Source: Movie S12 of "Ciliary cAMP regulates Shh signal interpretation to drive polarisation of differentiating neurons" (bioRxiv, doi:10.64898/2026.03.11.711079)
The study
The authors electroporate chick embryo spinal cords, culture trunk slices and film single differentiating neurons, testing how the ciliary proteins Smo and GPR161 and ciliary cAMP relate to Shh signalling and axon formation. Neurogenin-2 is co-electroporated to promote differentiation.

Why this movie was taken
It is the DMSO carrier control for treatment with the Smo agonist SAG (20 µM). The cell expresses mKate2-GPI (membrane, magenta) and GBS-NLS-KikGR, a nuclear reporter of Gli-driven transcription. KikGR is made green and light converts the existing pool to red, so green after conversion reports newly made reporter. Converted KikGR may also appear in the magenta channel (not stated). Left panel: merge; right panel: apparently green channel alone. The movie opens with a view labelled pre-photoconversion, then runs post-photoconversion to a printed 5:00 (probably h:min). Frames were probably 10 min apart. No scale bar is visible in the frames shown.

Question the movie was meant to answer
In DMSO, does green reporter signal return after photoconversion, and what does the cell's shape do meanwhile?

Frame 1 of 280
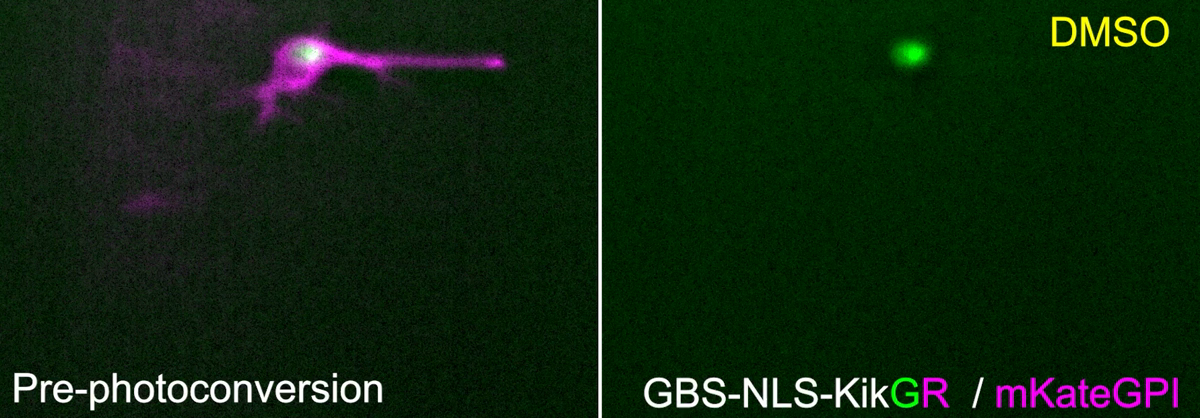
The subject is a newborn spinal cord neuron and its recent history of Gli-driven transcription. In the canonical pathway, known from other work, Shh relieves Patched's inhibition of Smo. Smo accumulates in the primary cilium while GPR161 leaves, ciliary cAMP and PKA activity fall, and Gli proteins shift from repressor to activator. Here Gli activity drives nuclear KikGR from Gli-binding sites, while mKate2-GPI outlines the membrane; the cilium itself is not labelled.

Before conversion the neuron already holds green KikGR, concentrated in the nucleus, so Gli-dependent transcription has probably been active at some point. Because fluorescent proteins persist, this pool cannot say whether the pathway is still on. Converting it to red resets the readout: returning green would mean newly made reporter, with a delay for translation and maturation. DMSO gives the baseline without added Smo agonist.

The neuron is polarised but has not clearly settled into its final shape. One long, thin process with a brighter tip leaves the soma, while short, branched protrusions extend from the opposite side. The long process could be a remaining apical attachment or an axon; the short branches resemble the exploratory protrusions that precede axon formation. A single frame cannot decide, so growth or retraction will be informative.

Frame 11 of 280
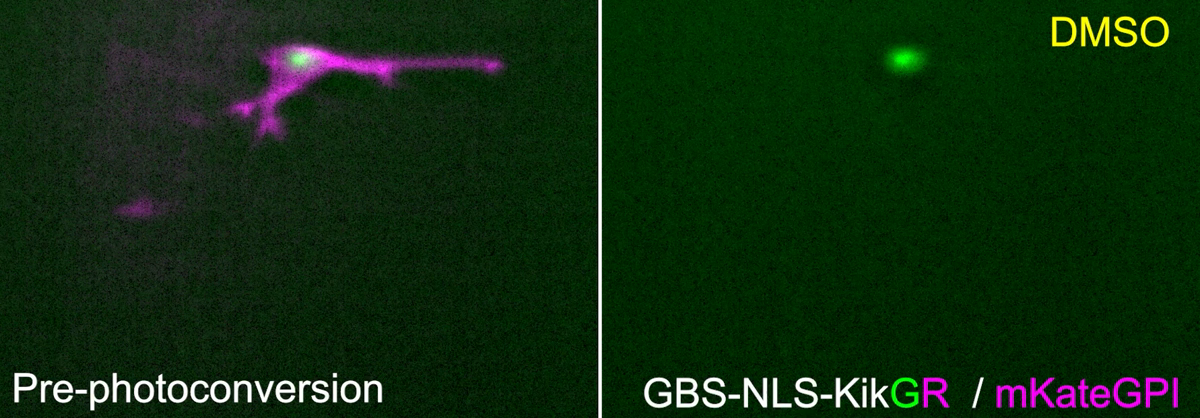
The neuron is remodelling its short protrusions while its long process stays in place. The branched process opposite the long one has become more slender and drawn out, and now ends in two distinct, broadened tips. The soma above it has narrowed from a rounded to a more angular shape, so cytoplasm and membrane may have been redistributed into the process. A side branch on the long process has changed from a wispy filament to a shorter, thicker stub. The change appears as a single step after a static opening, probably one imaging interval of about 10 min. That speed fits actin-driven protrusion and retraction, although actin is not labelled.

The long process shows no clear growth or retraction, so its identity remains open. The nucleus shifts only about as much as a neighbouring cell, which suggests tissue drift rather than nuclear migration. KikGR is still unconverted, so its persistent nuclear signal says nothing yet about current Gli activity.

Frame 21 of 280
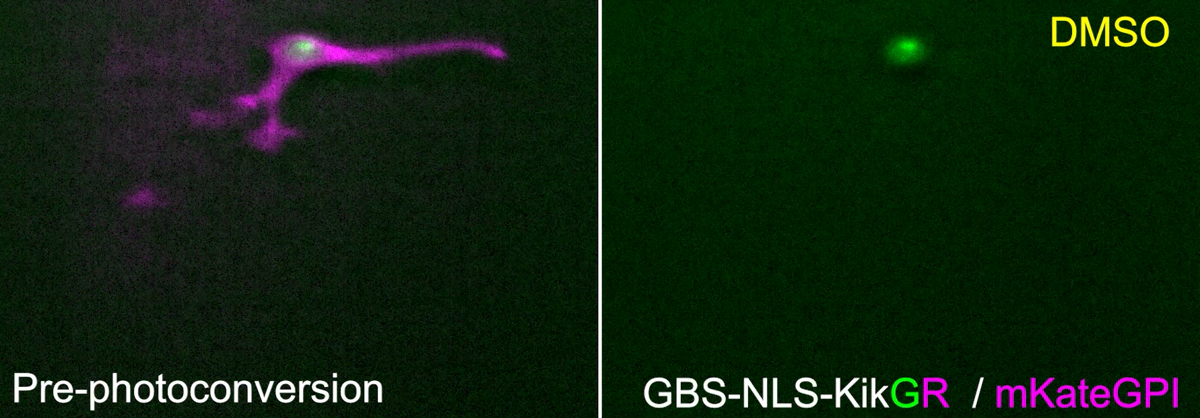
The neuron is still trying out short protrusions without committing to a new outgrowth, again in one step after a static stretch. The stub on the long process has almost disappeared, probably by retraction, and the point on the opposite side of the soma has smoothed away, so the soma is rounder again and its earlier angular shape was transient. The branched process has lengthened modestly relative to the soma, and its lower tip has spread into a broader ending with a side spike. This resembles growth-cone-like actin remodelling, but one spread tip does not establish an axon.

The long process keeps roughly its length but now curves and loses its swollen tip. The soma and a neighbouring cell shift together, so tissue drift may contribute to the bend.

Nuclear KikGR is dimmer and uneven, with a bright patch to one side. Focus, bleaching or redistribution within the nucleus could explain this. The pool is still labelled as unconverted, so dimming is not evidence of falling Gli activity.

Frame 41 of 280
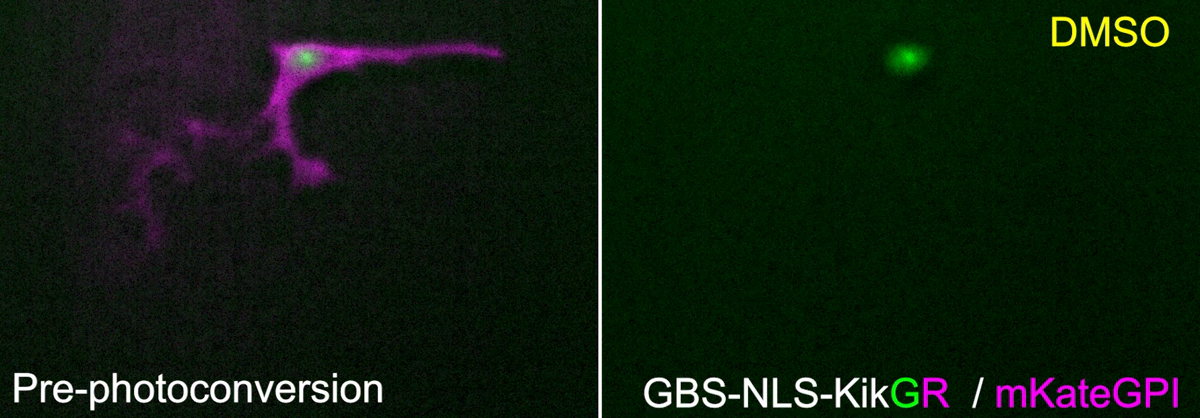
The neuron now favours one of its exploratory branches. Over two steps, probably about 20 min, the lower branch advances away from the soma and bends toward the side of the long process, its spread tip first narrowing and then fanning out again. The short stub higher on the same stalk shrinks into the shaft during the second step. Growth at one tip alongside loss of a side branch fits local actin-driven advance and withdrawal, and the broad ending resembles a growth cone. This could be early axon formation, but its persistence is still untested.

The soma regains its pointed corner, so that shape recurs, perhaps as tension from its processes changes. The long process straightens without clear growth or retraction.

Faint branched membrane appears where isolated patches lay, too abruptly to be clearly growth; a focus change could reveal it, and its owner is uncertain. The patch I treated as a neighbouring cell may belong to this arbor, weakening my tissue-drift argument.

Nuclear KikGR remains unconverted and uninformative about current Gli activity.

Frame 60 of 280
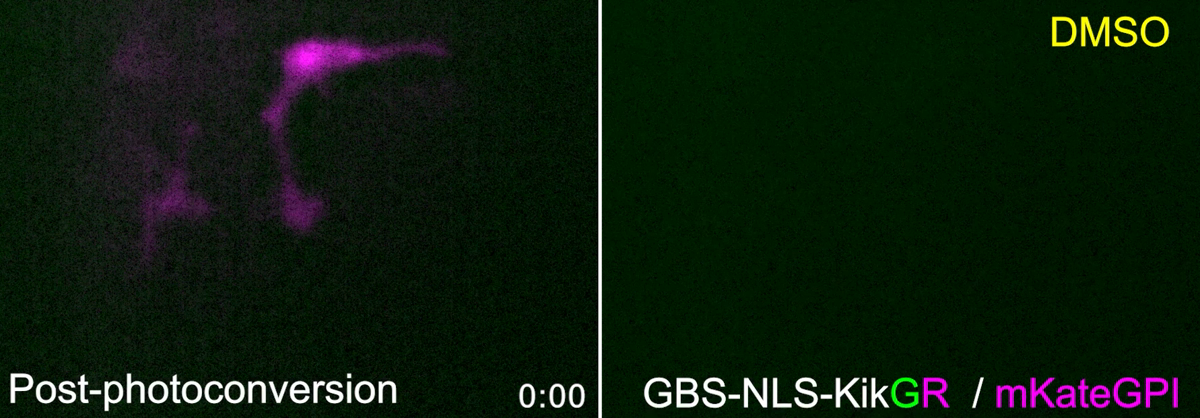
Photoconversion has reset the neuron's Gli readout. At 0:00 green nuclear KikGR falls to background, while the magenta signal brightens where the nucleus sat. That pairing fits the stored reporter being converted to red rather than simply bleached or lost. The loss of green therefore says nothing about Gli activity, but any green that returns should mainly reflect newly made KikGR.

The neuron keeps extending its favoured branch. Before conversion it lengthens and its tip flares; by 0:00 it is longer still, with a thin shaft, a swelling partway along it and a rounded ending. This persistence strengthens the case for an early axon, though it is not proof.

The long process visibly shortens for the first time, in two steps, after briefly bearing a side spike. It is probably withdrawing, as a detached apical process would, although the softer focus at 0:00 may hide its faint end.

The faint arbor loses its apparent link to the stalk and changes shape independently, so it more likely belongs to another cell.

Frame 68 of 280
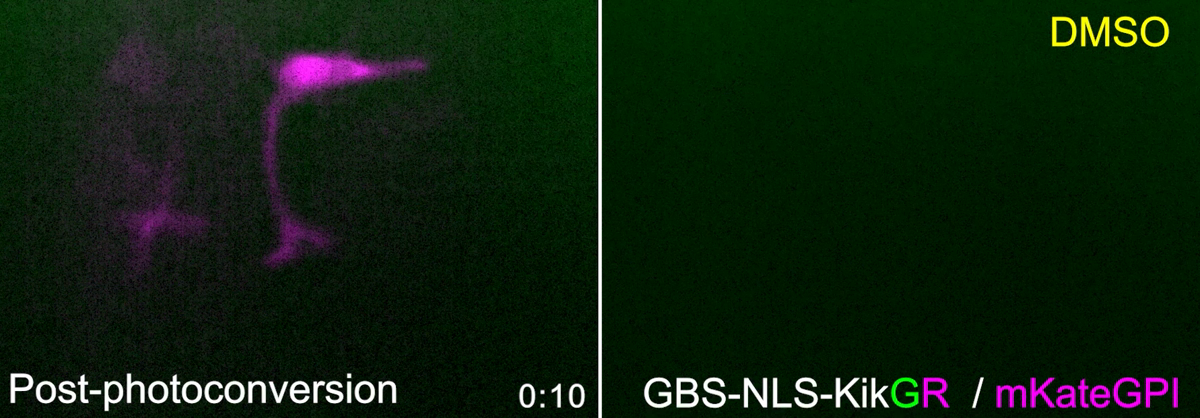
The neuron keeps investing in its favoured branch while the opposite process continues to withdraw, and Gli-driven reporter has not returned. In the 10 min after conversion, the branch's rounded ending opens into a fork with two pointed arms, its mid-shaft swelling disappears and the small spur beneath the soma fades. The shaft is now smooth and the branch slightly longer relative to the soma. A compact tip reopening into separate arms fits a growth cone probing two directions, probably through local actin assembly, and the smoother shaft is consistent with consolidation.

The long process ends closer to the soma although the cell is now sharper, so retraction is more convincing than a tip lost to blur. The soma and the separate faint arbor shift the same way, suggesting drift rather than soma migration.

The green background rises diffusely without a nuclear focus, so it is not evidence of new KikGR. Ten minutes is also probably too short for synthesis and maturation, so this absence cannot yet establish low Gli activity.

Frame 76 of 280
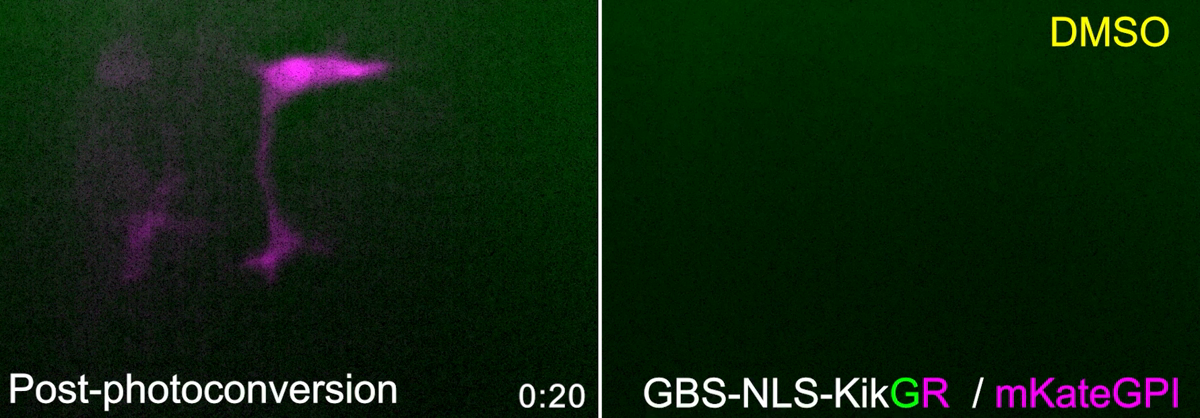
The neuron's growth cone is choosing between its two arms, with little net advance. By 0:20 the arm on the long-process side has thinned to a faint wisp, while the other remains bright, reaches further outward and carries a small spike. Selective stabilisation of one arm's actin and adhesions could explain this asymmetry. However, a side arm on the separate arbor fades at the same time, so a slight focus change may exaggerate the loss.

The long process shortens again relative to the soma and now merges with it as a stout taper. Its membrane and cytoplasm are probably being drawn back into the cell body, continuing the withdrawal. The soma also pulls into a broad cone at the branch base and sends out a short point on the side opposite the long process, so its shape is still being remodelled.

No green nuclear focus has returned against the diffuse background. At 20 min, maturation delay could still hide new KikGR synthesis, so Gli activity remains unresolved.

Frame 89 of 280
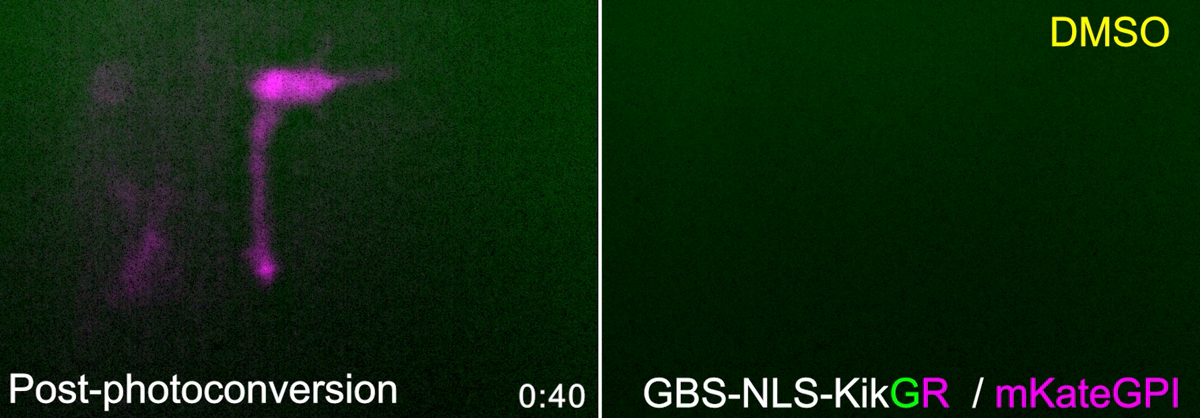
The neuron has folded its growth cone back into a compact tip. By 0:30 the faint arm is gone and the remaining ending points outward as a single wedge, slightly farther from the soma. By 0:40 it has rounded into a bright knob with a small side bump, giving back that gain, while the shaft is straighter and looks thicker. This fits loss of peripheral actin protrusions and a pause, perhaps with tension or material redistributed along the shaft. Softer focus may exaggerate the thickening.

On the opposite process, the stout taper first shortens to a blunt end, then a thin, faint extension projects beyond it, with a fine spike nearby. My account of steady withdrawal was too simple: this side can probably still protrude, although a previously out-of-focus remnant could reappear the same way.

The soma and a nearby cell drift together. No nuclear green KikGR has returned by 0:40, but maturation delay still limits what that says about Gli activity.

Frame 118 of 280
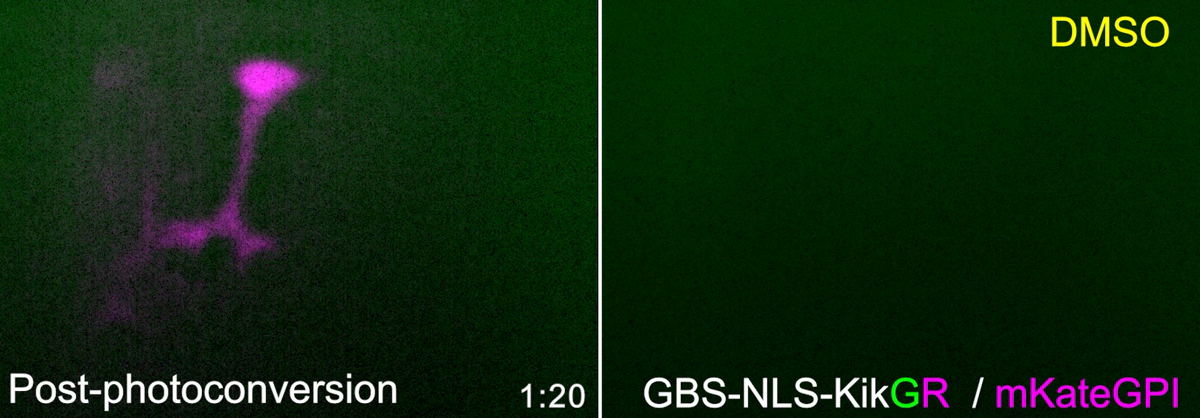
The neuron pulls its leading process back, then rebuilds a wide growth cone that probes two opposite directions. By 0:50 the compact knob is gone and the shaft has shortened by roughly a quarter, ending in a side arm toward the faint arbor and a small forward spike. That arm thickens by 1:00, a second arm opens on the other side by 1:10, and by 1:20 the first has stretched to lie beside the arbor, though contact cannot be judged. Retraction followed by renewed spreading fits actomyosin contraction giving way to actin assembly, probably as the cone seeks a new heading. The compact tip at 0:40 thus preceded withdrawal, and the shaft was less consolidated than I suggested.

The opposite process is drawn in by 1:10, and the soma compacts by 1:20, supporting resumed withdrawal.

No nuclear green KikGR appears by 1:20, but this is too early to call Gli activity low. In a companion neuron from the same study, treated with SAG, renewed reporter becomes clear only about 3 h after conversion.

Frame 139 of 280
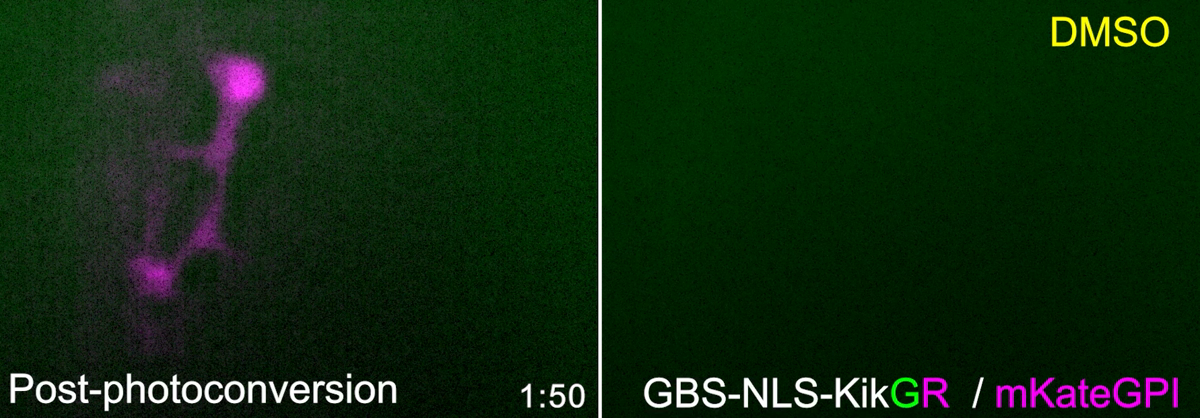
The neuron shifts its two-way growth cone toward one favoured arm and starts a new collateral. At 1:30 both arms end in swollen tips, and by 1:40 both have lengthened. By 1:50 the arm away from the faint arbor has collapsed to a wisp, while the arbor-side arm reaches farther and ends in a bright knob. Competition for actin, adhesion or membrane could leave one arm stabilised and the other withdrawn, although overlap with the arbor may add to the knob's brightness, and contact remains unproven.

A thin side branch emerges mid-shaft by 1:40, and its base broadens into a wedge by 1:50, as expected when local actin protrusion gains material. The soma rounds up, sprouts a short corner and shifts toward the arbor while the arbor's upright process barely moves, so drift alone no longer explains its displacement.

Nuclear green KikGR is still absent at 1:50. The remodelling proceeds without detectable reporter renewal, but at this age even active Gli-driven synthesis might not yet show.

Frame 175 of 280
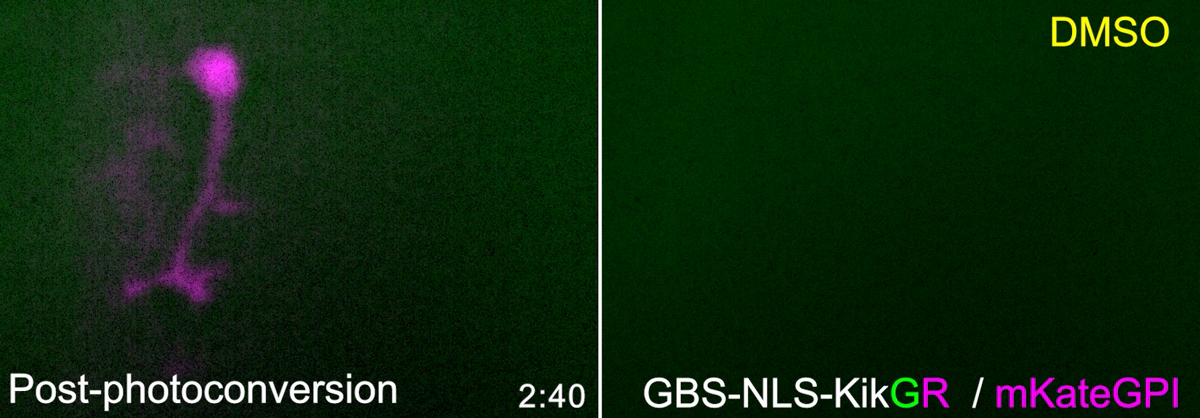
The neuron lengthens its leading process by moving the growth cone's branch point forward, while individual arms and side branches remain provisional. The shaft between soma and fork gains about 30% in length from 1:50 to 2:40, probably as microtubules and membrane fill in behind the cone, although some of the gain comes from the soma shifting the other way.

The cone stays two-armed. The arm that had been a wisp is broad again by 2:00, when the arbor-side arm thins almost to a break. The arbor-side arm then stretches into a pointed extension at 2:10–2:20 and shortens and thickens by 2:30, before both arms stand out at 2:40. Material may be moving back and forth between the arms. The arbor-side collateral has gone by 2:00, and a new one appears by 2:40 on the opposite side of the shaft, so the earlier wedge did not mark a lasting branch. A small shoulder stands on that side at 2:10–2:20 but is smoothed out at 2:30, so its link to the new collateral is uncertain.

The soma bulges sideways by 2:30 and rounds up by 2:40, perhaps through cortical contraction or nuclear movement.

No nuclear green KikGR is detectable at 2:40, still within the lag before renewed reporter becomes clear in the companion SAG-treated neuron, so low Gli-driven synthesis is possible but not yet shown.

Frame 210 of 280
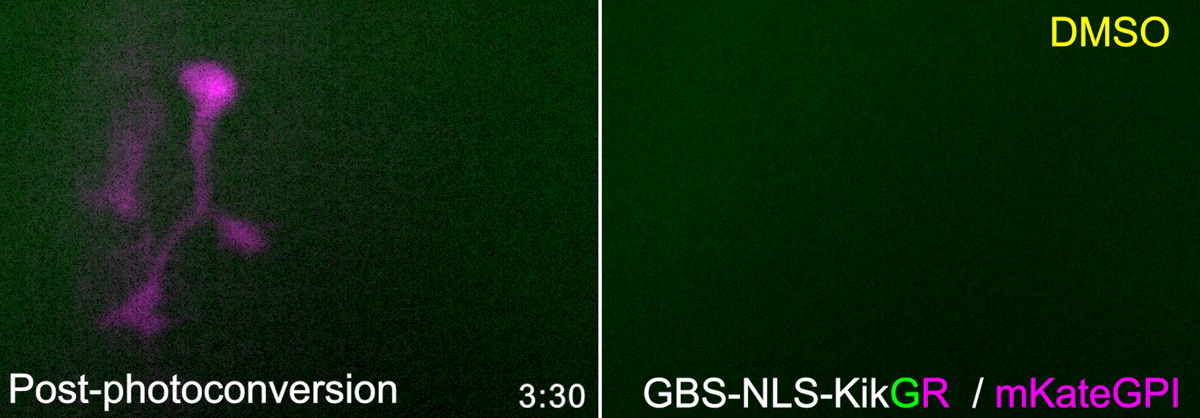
The neuron now supports two competing outgrowths, because the new collateral survives and gains its own swollen ending. From a thin spur at 2:40 it becomes a wedge by 2:50, then lengthens into a club on a slender neck by 3:30. Such a tip resembles a small growth cone, probably supplied with membrane and actin through the neck. The neck nearly vanishes at 3:00 and thickens again by 3:20, suggesting thinning or a focus change rather than severing. Its 50 min persistence sets it apart from earlier collaterals, though microtubule entry cannot be seen.

The main growth cone stretches its arbor-side arm at 2:50, folds its arms into a compact tip by 3:10, then advances and spreads again by 3:30. This time compaction precedes extension, so it does not reliably predict withdrawal. The shaft beyond the collateral lengthens, while the soma-to-branch segment changes little.

Nuclear green KikGR remains undetectable at 3:30. By this time a companion SAG-treated neuron already shows a clear nuclear return, so low Gli-driven synthesis here becomes the likelier reading.

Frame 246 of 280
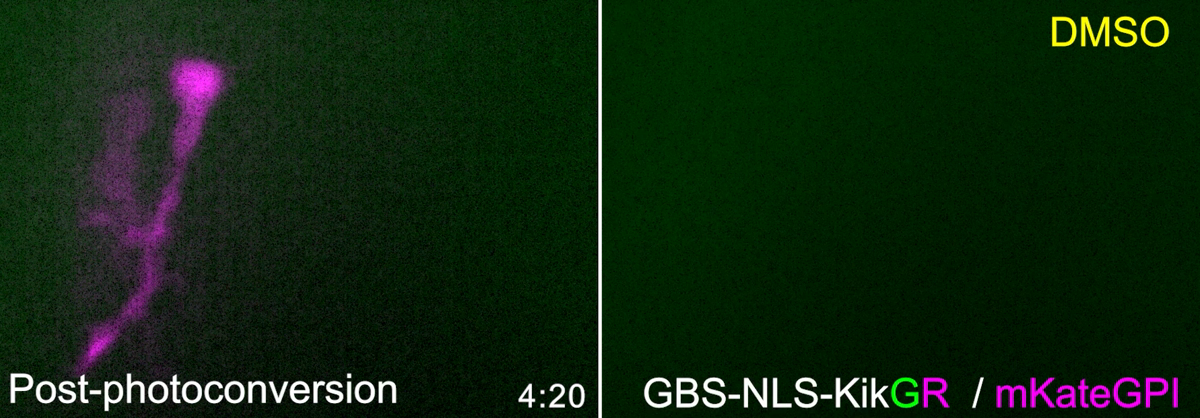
The neuron drops its rival outgrowth and returns to a single leading process. The collateral first stretches farther, by about a quarter, into a thin spindle with an almost invisible neck at 3:40. It is then cut back to a short spike on the shaft within one interval, by 3:50, and has gone by 4:20. Its roughly hour-long survival therefore did not mark a lasting branch. As it withdraws, most of the bend at its base eases and the shaft swings toward the faint arbor, as if the collateral had been pulling sideways; released tension is a plausible cause.

The main growth cone favours its arbor-side arm, loses the other by 4:10 and ends in a bright, tapered tip, reaching about a fifth farther from the soma than at 3:30. Most of that gain comes after the collateral has shrunk, so membrane and cytoskeletal supply may have been redirected here. The soma extends a stout taper into the shaft, while a new spur appears toward the arbor, with contact unproven.

Nuclear green KikGR remains undetectable at 4:20, when a companion SAG-treated neuron glows brightly in its nucleus, so this axon-like extension proceeds without comparable renewal of the Gli reporter.

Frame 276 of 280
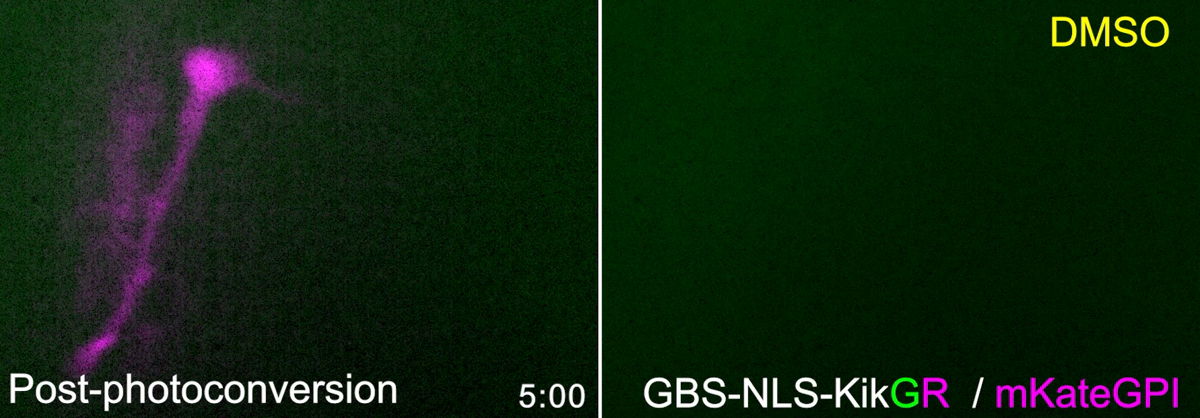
The neuron holds its leading process while straightening it and opening a thin new outgrowth from the soma. The arbor-side spur is lost by 4:30, as a faint spur appears on the opposite side at the base of the soma's taper. This shrinks to a stub at a sharp kink by 4:40 and is gone by 4:50, and the shaft is nearly straight by 5:00. A bend easing as a side branch disappears repeats the earlier pattern, supporting local pulling and released tension.

The bright main tip makes little clear net advance. From 4:40 the soma forms a point facing away from the arbor, with a fine filament still present at 5:00. It is probably a new protrusion, although refocusing on an existing one is possible.

No nuclear focus of green KikGR returns by 5:00. Over the last hour any nuclear excess is only 1–2% of the starting signal, too small to tell a trace of new reporter from uneven background or stray red signal. A companion SAG-treated neuron shows a bright nucleus by this time, so low Gli-driven synthesis is the likelier reading while an axon-like process persists. This does not show that low Gli output causes the outgrowth, or exclude Smo signalling independent of Gli.

